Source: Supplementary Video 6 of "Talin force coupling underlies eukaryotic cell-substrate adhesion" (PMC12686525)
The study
The authors compare talin from the amoeba Dictyostelium discoideum (TalA, TalB) with mammalian talin-1, in amoebae and in fibroblasts, and test what amoeboid talin can do mechanically. SibA is a Dictyostelium transmembrane protein with similarities to integrin beta subunits.

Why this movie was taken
It is one of three matched conditions filmed under confinement: fibroblasts lacking talin-1 and talin-2 (Tln1/2-/-) alone (Video 5), with SibA only (this movie), and with SibA plus TalA (Video 7). Cells were seeded on a pLL-PEG (passivated) surface and confined to a height of 5 µm with a micropillar confiner. Brightfield, single panel, no fluorescent marker; 20× objective. The file opens with a text card. The clock, probably h:min:s, reads 14:27:00 in the last frame; the supplement says 12 h of recording and the methods 8 h, so the exact duration is unsure. The frame interval is not stated. Scale bar 50 µm.

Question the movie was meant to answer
How do talin-deficient fibroblasts expressing SibA alone behave under confinement, in shape and in movement, over several hours?

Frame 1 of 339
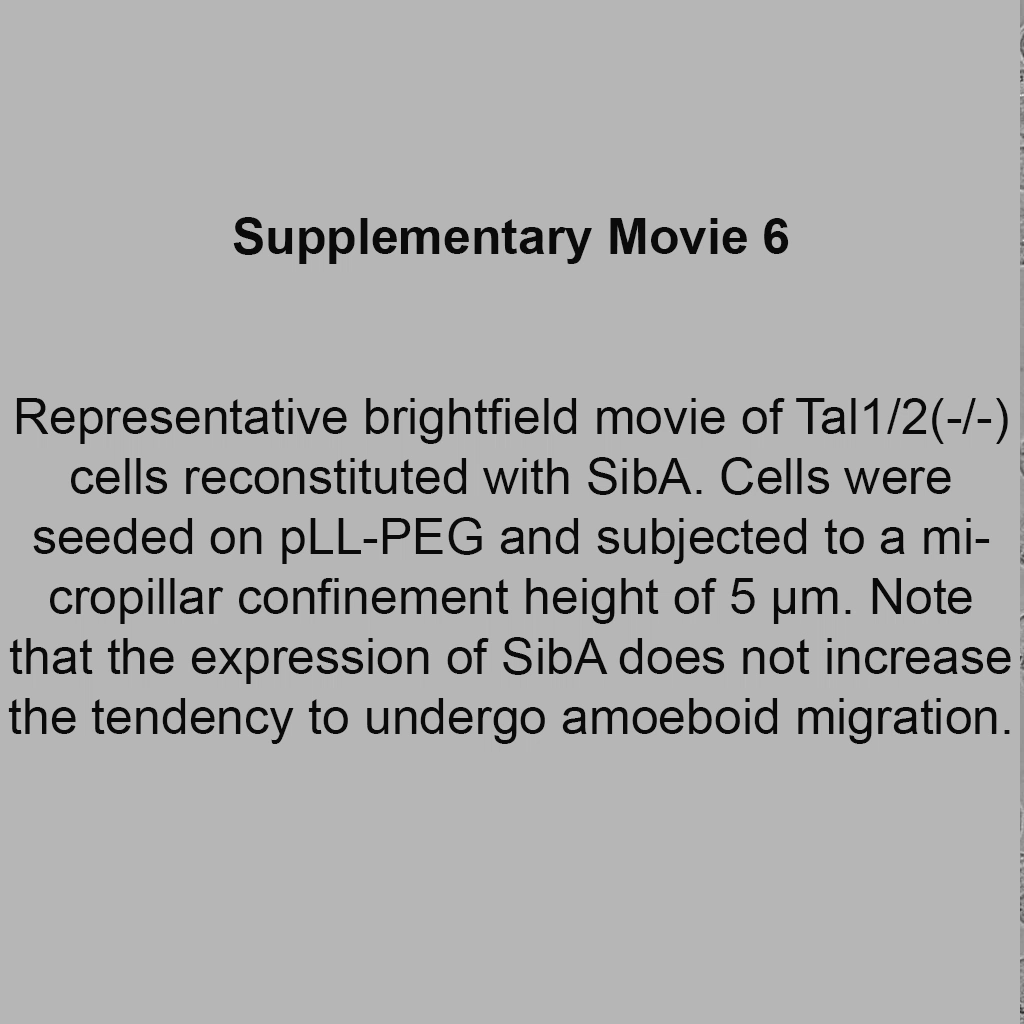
The system is a fibroblast stripped of its main adhesion clutch. In normal fibroblasts, talin binds the cytoplasmic tails of integrin beta subunits, activates the receptors and couples them to flowing actin, so that actomyosin force becomes traction on the matrix. Without talin-1 and talin-2, such cells are known to stay round and adhere poorly. These cells carry SibA, an amoeboid transmembrane protein resembling integrin beta, but lack TalA, its presumed partner on the actin side. The experiment asks whether the receptor alone can restore useful coupling.

The surroundings make that a demanding test. PEG passivation leaves little for receptors to grip, while a 5 µm ceiling flattens the cells. In other cell types, squeezing with low adhesion can raise cortical contractility and trigger blebbing and fast amoeboid migration, which relies on friction or weak, nonspecific coupling to the walls. SibA might add some coupling, or, unlinked to actin, it might do little.

This frame holds only the title card, so the cells' starting state cannot yet be read. The card gives the authors' conclusion, that SibA does not increase amoeboid migration; the coming frames must show how cells round, bleb or move, and judging "increase" needs the matched Video 5.

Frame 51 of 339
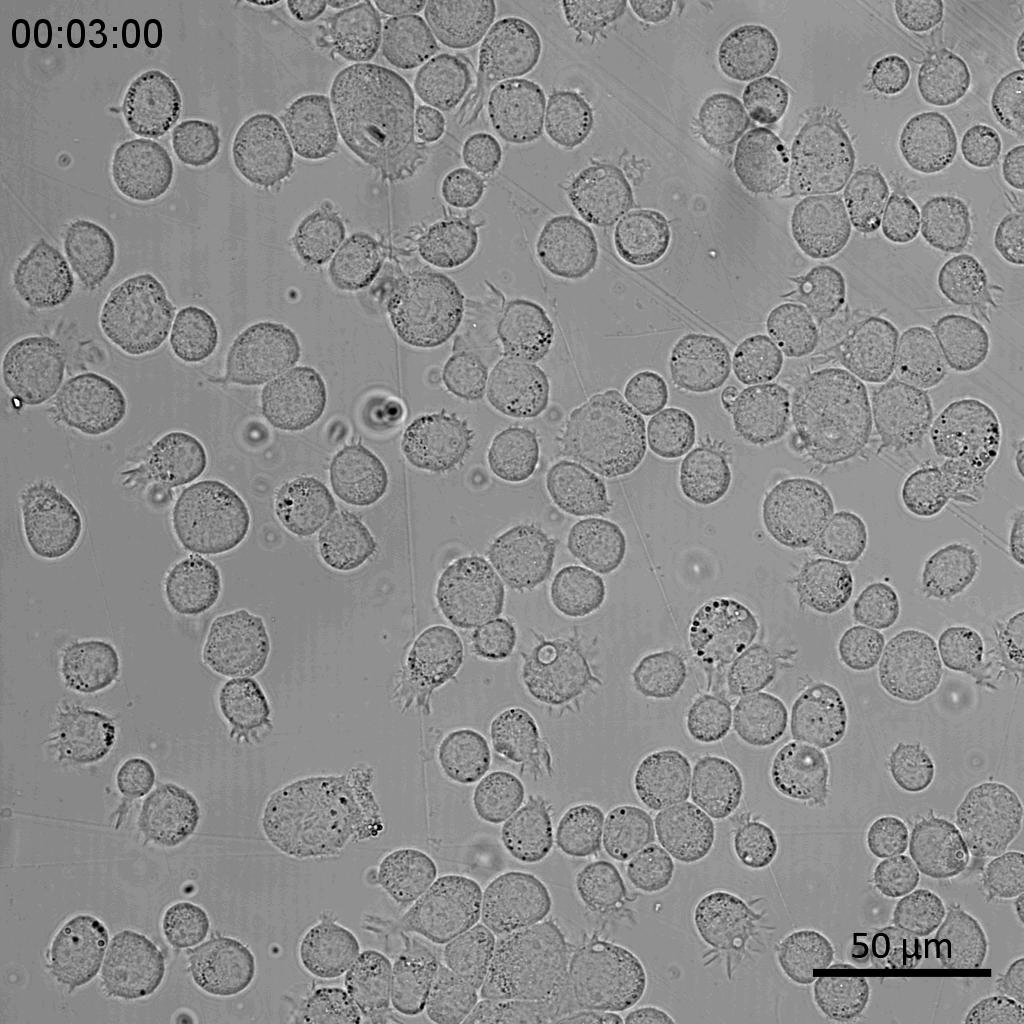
At the start of the recording, the fibroblasts are round and do not spread, as expected when integrins lack a talin link to actin and PEG offers little to grip. Nearly all are discs about 15-25 µm wide, probably held round by cortical tension and flattened by the ceiling. None shows a broad lamellipodium, so SibA alone has not restored spreading here.

The cortex still makes protrusions. Many cells carry short spikes, often in a tuft on one side, which could be actin-based filopodia or retraction fibres; a still frame cannot separate them. One large cell has a granular lobe at one end, perhaps a bleb or a polarised front or rear. This suggests that some cells are already asymmetric, but asymmetry is not migration.

Most cells touch neighbours, so later displacement could partly be pushing. The clock implies about 3 min per frame, probably too slow to resolve single bleb cycles, though sustained migration should show.

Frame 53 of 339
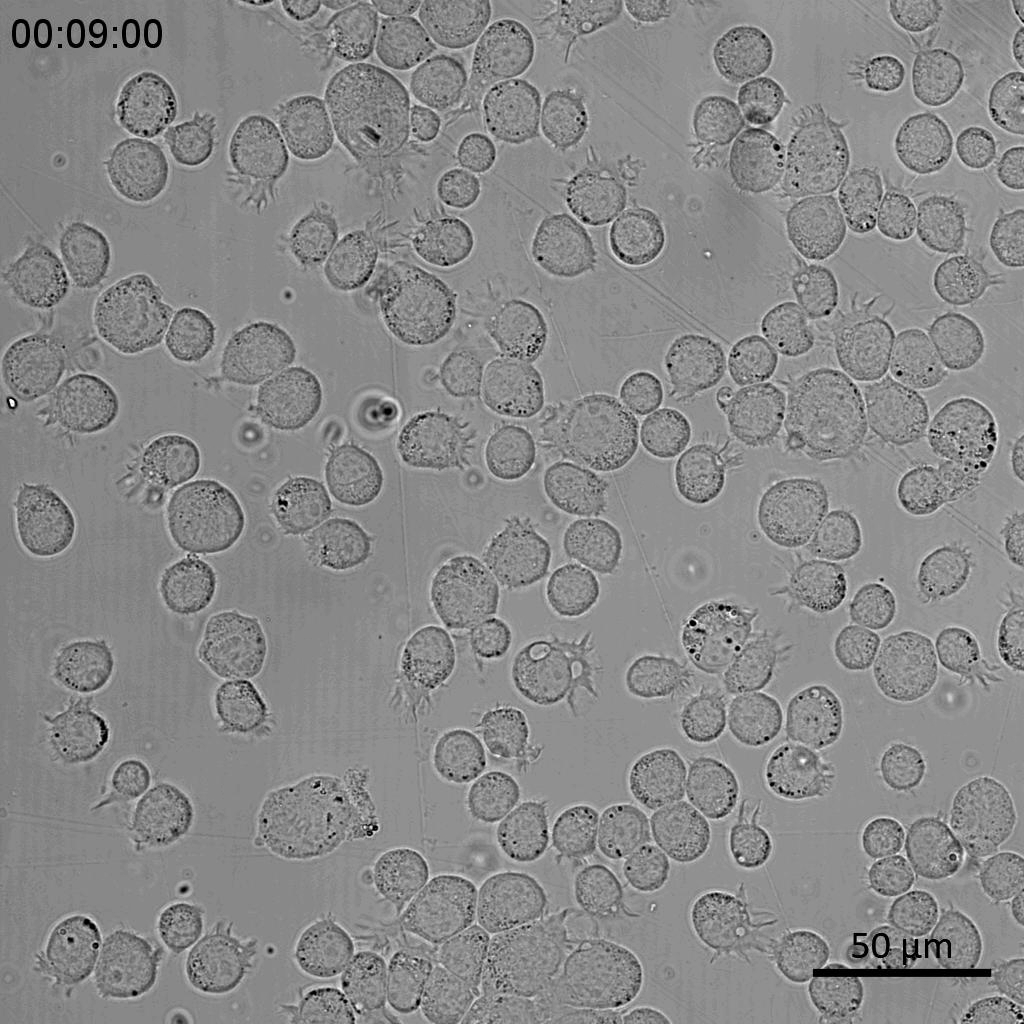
The fibroblasts' cortex is actively protruding, but this activity is not moving the cell bodies. Within six minutes, several nearly smooth or short-bristled cells put out spikes several micrometres long, mostly on one side. In one cell beside the very large cell, short bristles lengthen into a tuft whose tips advance outward while the body hardly withdraws. That makes actin-driven, filopodium-like growth more likely than retraction fibres for these new spikes, though older ones could still be either. Another, vacuolated cell goes from spikes around most of its edge to thicker projections gathered on one side, so its polarity can reorganise within minutes.

Neighbours keep their positions relative to one another, and the small shift they share is stage drift. Actin assembly therefore does not depend on talin here; what is probably missing is grip, with spikes growing but transmitting too little force to pull the cell. Six minutes is too short to exclude slow migration.

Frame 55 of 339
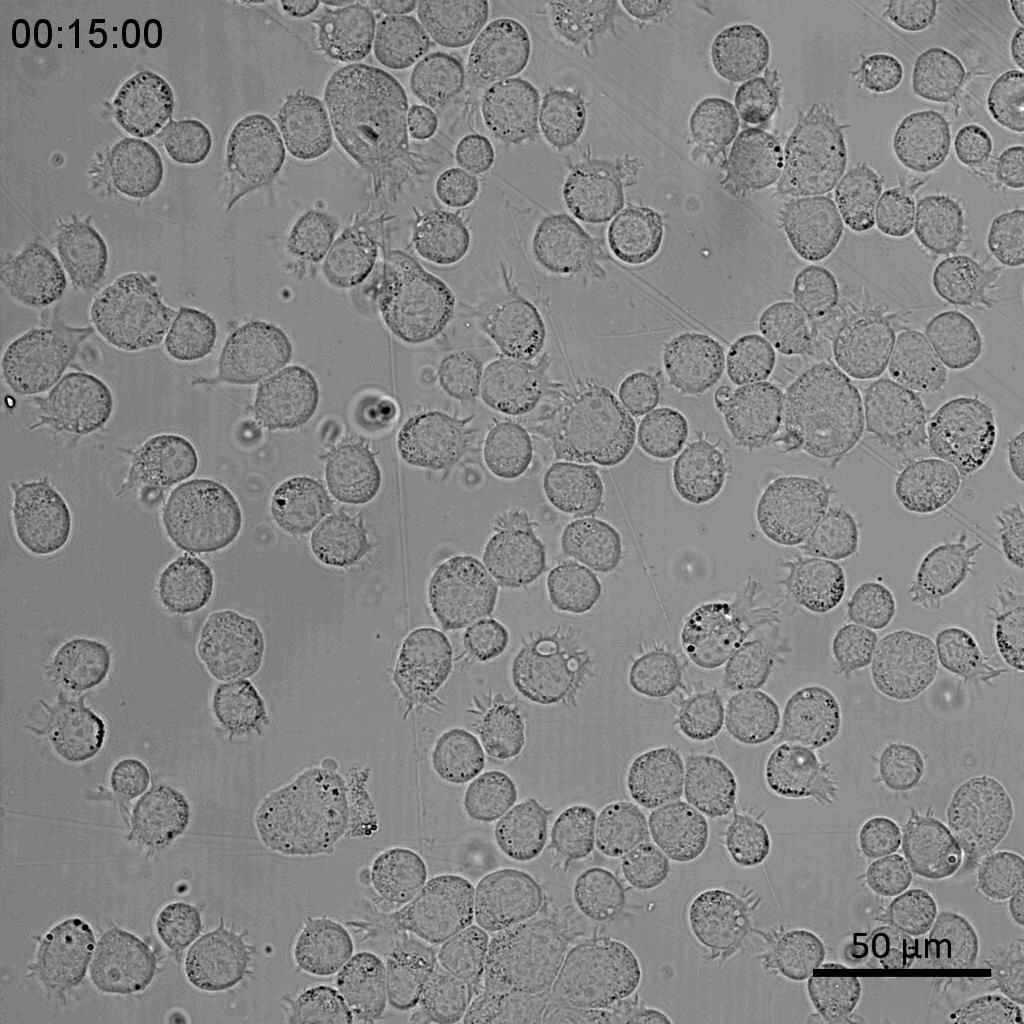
The fibroblasts keep remodelling their cortex, but the asymmetry it creates is short-lived and does not become travel. The vacuolated cell loses its one-sided thick projections and by 15 min bears fine spikes around most of its edge, reversing the polarisation noted earlier. Elsewhere, one cell loses its spikes and turns smooth while its neighbour grows a new tuft, so protrusive sites probably switch on and off locally without a stable front.

A few cells deform more. One replaces a spike tuft with a single tapered tail, and others draw out into pear shapes or send out pointed extensions. These may be gathered protrusions or weak local attachments; the frames cannot tell. The large lobed cell gains a small, clear, rounded bulge, probably a bleb, suggesting that cortical pressure can also drive protrusion here.

Apart from the shared drift, cell bodies stay essentially in place, which fits poor coupling to the walls, though slow migration is still possible.

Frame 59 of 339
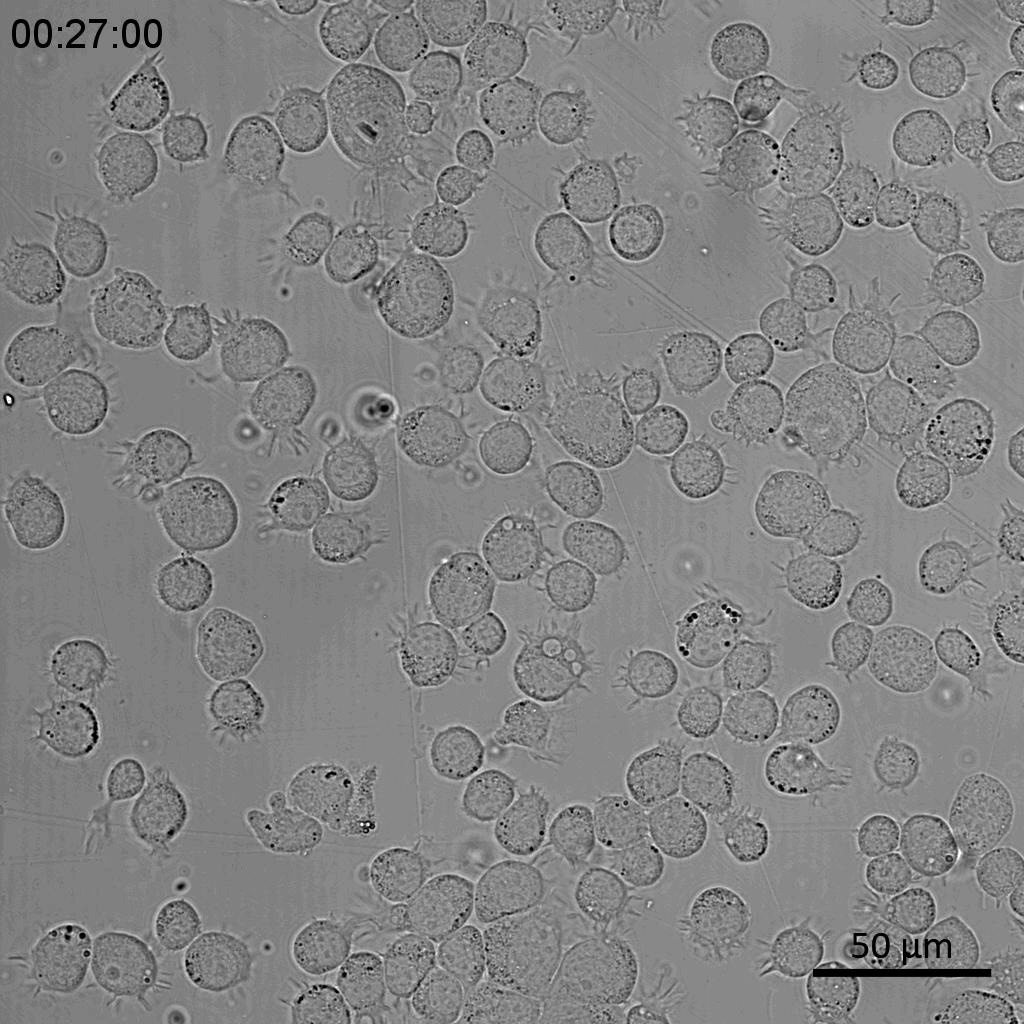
Tuft-bearing fibroblasts keep relocating their protrusions instead of holding a front. One cell loses a tuft on one side by 24 min and by 27 min bears spikes on the opposite side, so its polarity reverses without net travel. In the cell above it, the tuft shortens as clear vacuoles appear beneath it, possibly macropinosomes from closing membrane folds. A small cell nearby trades its tuft for a thin fan and shifts several micrometres relative to its neighbours, the first convincing body displacement, though too brief to call migration.

The large lobed cell cleaves into two bodies between 18 and 21 min. The speed fits cytokinesis, in which a contractile actomyosin ring closes within minutes; the lower product holds a dense band, probably condensed chromosomes, and throws out polar blebs by 24–27 min, as dividing cells often do. Furrowing can therefore occur here without talin, although abscission is not shown. The cell's earlier bleb probably reflects division more than migratory pressure; the granular lobe stays apart and unexplained.

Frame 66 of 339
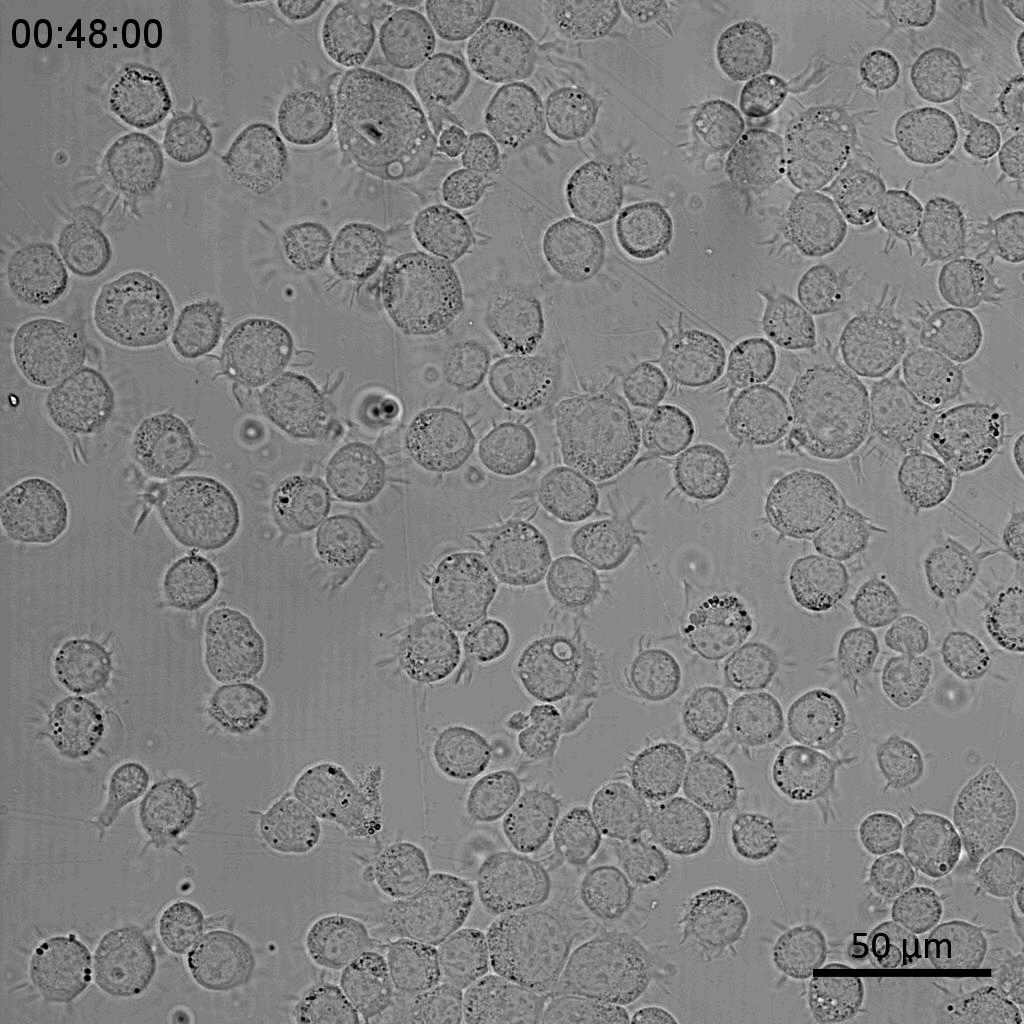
The fibroblasts can hold a protrusive side for many minutes and still fail to move. A cell bordering the central cluster keeps spikes on its free edge throughout these 21 min, and a nearby smooth cell grows a tuft by 39 min that is still there at 48 min, yet both bodies stay in place among their neighbours. Unstable polarity, which I stressed earlier, is therefore not the whole explanation; poor force transmission to the walls fits better.

Stretched shapes also relax: several pear-shaped or tailed cells become round, probably as cortical tension pulls in weakly held extensions. A neighbour of the very large cell in the central cluster resorbs a folded, bleb-like lobe by 42 min.

The lower product of the earlier cleavage rounds up, favouring cytokinesis over death. A second large cell elongates at 45 min and appears as two smaller bodies at 48 min, probably another division, so the cortex can apparently constrict even though cells gain no traction.

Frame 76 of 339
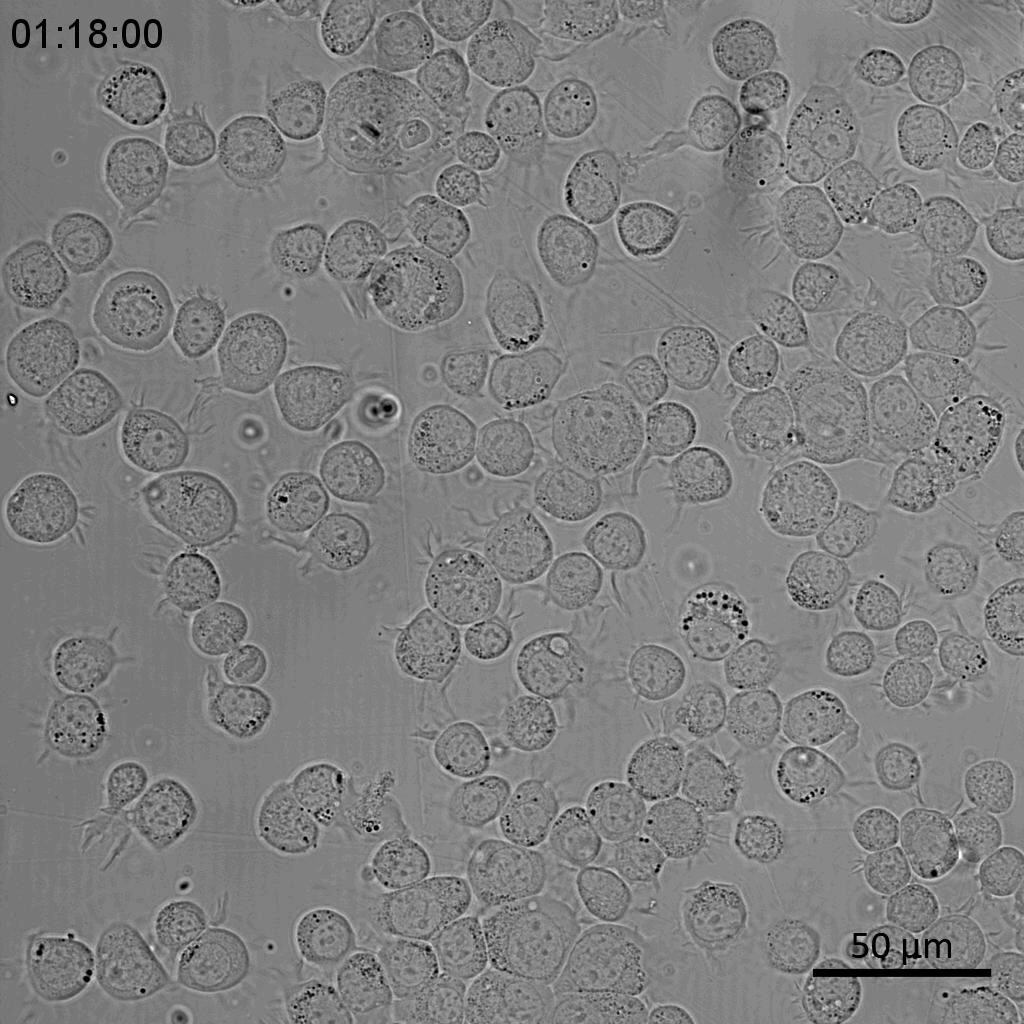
The fibroblasts deform more over this half hour, yet most stay beside the same neighbours, so protrusion still yields almost no travel. In one cell at the edge of the group, a spike tuft gathers into a long, thin tail by about 63 min. By 78 min the tail has shortened to a blunt taper while the body has hardly shifted, suggesting its contact was too weak to pull on. Several cells become wedge-shaped; one shifts about 5 µm toward its new corner, a small displacement that could still be shape change.

Cleavage continues: in the left-hand chain an elongated cell furrows around 54–57 min and is two unequal bodies by 63 min. A dense bar in the smaller body, probably its condensed chromosomes, makes cytokinesis likely, though abscission is not visible.

The very large cell near the top flattens and widens, so limited spreading is possible without talin. As its thin edge advances, a shrunken, blebbing neighbour at its border passes inside its outline between 1:09 and 1:15 and lies in a sharply bounded space. This fits engulfment of a dying cell, although the sheet could simply overlap it.

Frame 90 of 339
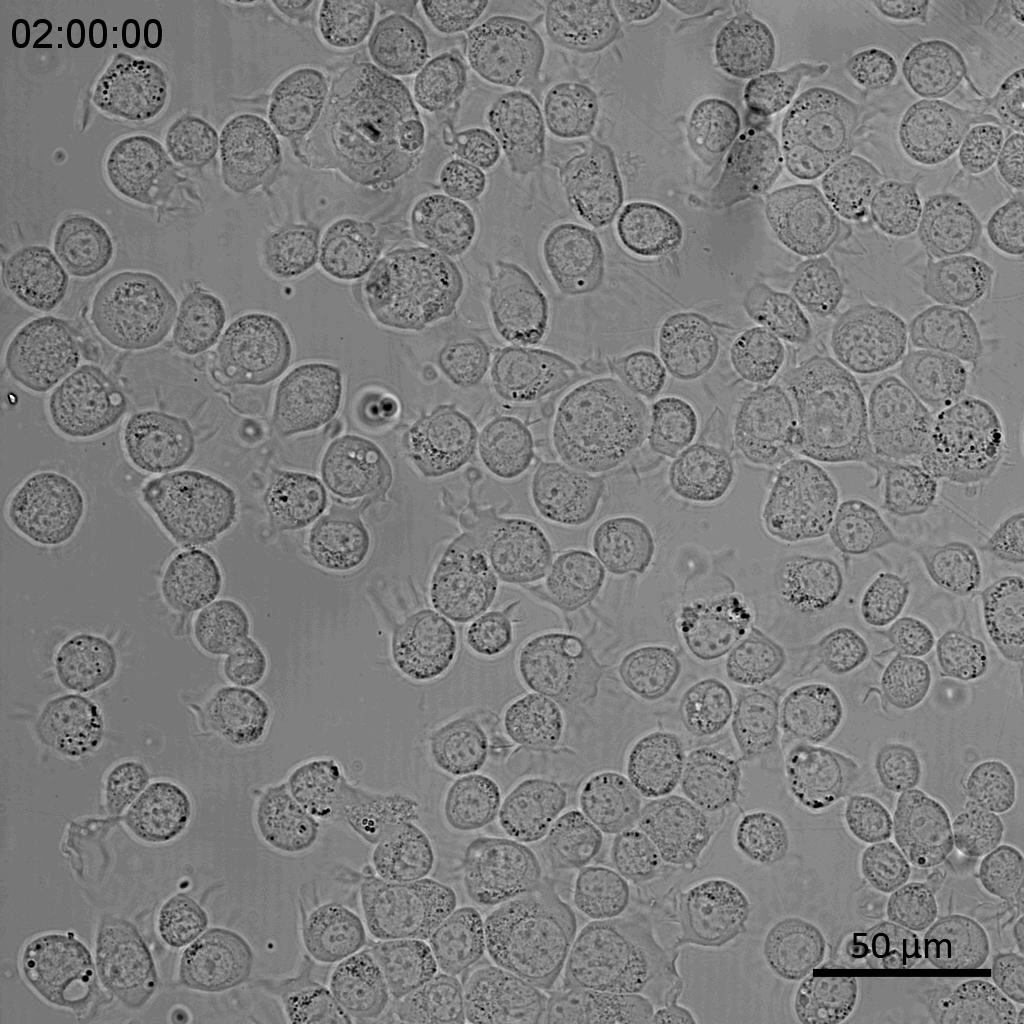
The fibroblasts now make broader protrusions, including thin veils and pointed corners beside the spikes, yet still gain almost no ground. The pair at the lower-left margin replaces long, finger-like extensions with a ruffled veil, and a fan-shaped sheet emerges from the central cluster; neither pulls its cell forward. Branched-actin assembly could produce such sheets, so protrusion is probably less limiting than grip. Another cell loses a long tail while its body stays put.

One granule-laden cell develops a clear, granule-free dome by about 105 min, still present at 120 min. This resembles a bleb, but its persistence could also mean a stabilised protrusion or a failing cell.

Clear vacuoles appear in several other cells, perhaps macropinosomes or stress-related swelling. The very large cell near the top narrows and lengthens, so its earlier widening was not steady spreading. The small body stays with it as its edge draws in, now a compact, sharply outlined inclusion at the margin. Being carried along favours engulfment over chance overlap, without proving it.

